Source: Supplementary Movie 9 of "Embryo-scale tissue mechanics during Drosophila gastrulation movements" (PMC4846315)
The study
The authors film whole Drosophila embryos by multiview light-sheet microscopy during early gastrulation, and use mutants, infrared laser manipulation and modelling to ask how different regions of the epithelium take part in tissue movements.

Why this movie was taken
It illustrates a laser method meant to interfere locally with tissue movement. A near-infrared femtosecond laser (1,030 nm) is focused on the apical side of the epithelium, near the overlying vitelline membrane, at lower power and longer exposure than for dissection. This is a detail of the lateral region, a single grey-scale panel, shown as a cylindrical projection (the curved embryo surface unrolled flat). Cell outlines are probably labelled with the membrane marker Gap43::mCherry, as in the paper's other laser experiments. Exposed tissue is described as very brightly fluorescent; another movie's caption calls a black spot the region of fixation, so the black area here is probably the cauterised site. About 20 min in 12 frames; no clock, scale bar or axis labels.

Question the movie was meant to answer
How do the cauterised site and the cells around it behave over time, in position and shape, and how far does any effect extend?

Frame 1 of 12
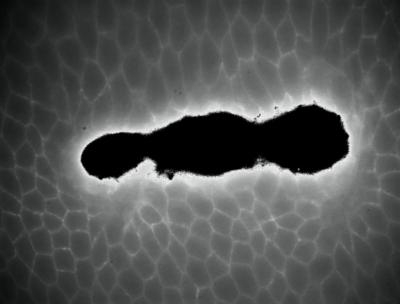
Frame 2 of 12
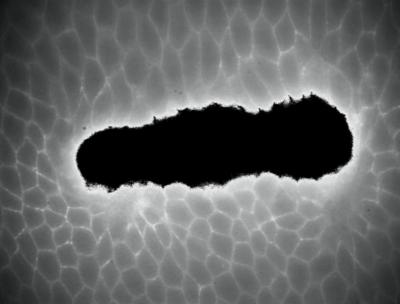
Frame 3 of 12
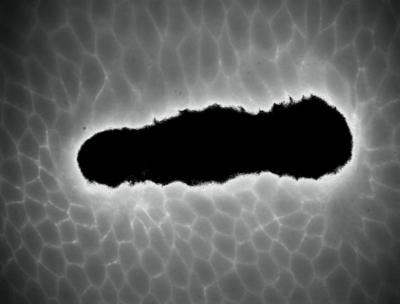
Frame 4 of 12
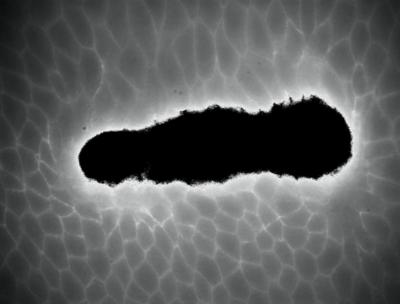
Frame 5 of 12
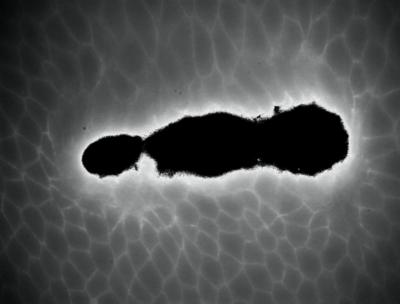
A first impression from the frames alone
Individual cell outlines near the waist are progressively lost, although the rim does not advance. Frames: in frame 1 a distinct ring-shaped cell outline and its neighbours lie close to the rim here. Over frames 2-4 the outlines become narrow, oblique and bright, and from about frame 5 a featureless haze occupies the place, with the first clear membranes farther out. The black area is mostly shrinking from frame 4, so loss into clipped signal does not explain it. Inference: the cells may be delayed casualties of heating, may shrink apically and leave the surface, or may be dragged below the imaged surface by moving neighbours. This would mean the affected zone is wider than the first frame suggests and develops over minutes. Scattered glare or loss of focus remains a simpler possibility.

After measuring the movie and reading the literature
The "lost" cell by the burn moved
The cell said to vanish beside a laser burn in a fly embryo can be followed to the end of the film, as can most of its neighbours, but a few cells right at the edge of burns do lose their outlines over time, for reasons the films cannot show.

What cannot be tested comes first: there are no depth sections, viability dye or nuclear marker, so the cause of any outline loss is untested.

The first reader reported that a ring-shaped cell and its neighbours beside the burn are progressively lost. I counted. Eleven cells on that flank were well outlined in frame 1; nine of the eleven are still outlined in frame 12, including the ring cell, which tracks back to within 1 px of its start. One fades only in frames 11-12 and one could not be tracked. The ring cell slides up to a cell width along the burn and less than half a cell away, with optical flow giving a similar path. Chance matching in this texture reaches 0.77 at the 95th percentile, and two of the ring cell's eleven steps fall below that, so the track also rests on the backward test and on the pictures. Its last measured area is halved, with a fuzzy border.

A narrower part of the observation survives. The strip against the rim, already poorly outlined in frame 1, loses further detail by frame 6, whereas a control strip along the same rim does not. I earlier called this patch fixed in place throughout; the data support that only from frame 5, and other measurements in the strip disagree. Brightness changes drive part of the black-area change in frames 2-4.

Other burns sharpen this and partly go against my reading. Movie 10 is the only one with resolvable edge cells. There, by eye, one outlined edge cell fades between frames 13 and 22 while its neighbours close over the place, and another fades between frames 34 and 46; several adjacent edge cells persist. Half of eight flow points moved away from that burn and three did not, so uniform retreat is not shown. Movies 15 and 16 show widening dark margins; Movie 14 is too zoomed out.

The source paper describes the burn as an immobile boundary and reports later tearing or detachment, and Supplementary Figs 9-11 do not follow edge cells. A later methods paper describes the tethering. Delayed lysis or necrosis beside other laser wounds is published.

Verdict: loss of the named cell is refuted; most neighbours persist. Loss of outline in a few edge cells is seen, its mechanism is unknown, and it would be a new case of a known kind. Low interest.

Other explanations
1. Delayed damage or death of edge cells. For: strip loses detail, cell 15 fades, two edge cells in Movie 10 fade by eye; delayed lysis is published for other wounds. Against: 9 of 11 outlined cells persist; no viability or nuclear marker. About 25% for a few edge cells, under 5% for the ring cell.
2. Edge cells sinking or squeezed out of the imaged surface. For: the Movie 10 cell near (52,47) fades between two neighbours that close over its place. Against: no depth data. About 35% for a few edge cells, 5% for the ring cell.
3. Glare or focus loss alone. For: membrane detail falls generally (2.12 to 1.16 from frame 2 to 12). Against: the control rim strip keeps its detail, and Movie 10 loses single cells while neighbours stay sharp. About 20% as sole cause.
These overlap and are not meant to sum to 100%.

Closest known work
Nearest for the movement: PMC4846315 (source, opened) and PMC7005178 (opened at passages): the same method tethers cells to the vitelline membrane while deeper burns leave cells free to move.
Nearest for edge loss: PMC8476025 (opened at passages): delayed cell lysis over minutes around pulsed-laser wounds in pupal notum, shown with nuclear and calcium markers. PMC11392819 (opened at passages): necrotic cells ring laser wounds in fly embryos, some dying tens of minutes later.
PMC9187723 (opened at passages): such burns used as anchor points. PMC4636290 (opened): no match.
Left as new: only the descriptive detail that a few edge cells beside an infrared cauterisation lose their outlines during gastrulation, cause unknown.

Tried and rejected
Optical-flow persistence of eight points in Movie 10 is withdrawn as evidence of survival, since flow never loses a point; 4 of the 8 moved 5-11 px away from the burn, 1 moved 2 px and 3 did not move away. Patch tracking of 24 Movie 10 seeds likewise cannot report loss, and enclosure there is too low to classify; fates were read by eye. First-membrane distance was noisy. Watershed failed for cell F and for the ring cell in frame 4. Movies 14-16 are too small or too zoomed out to follow edge cells.

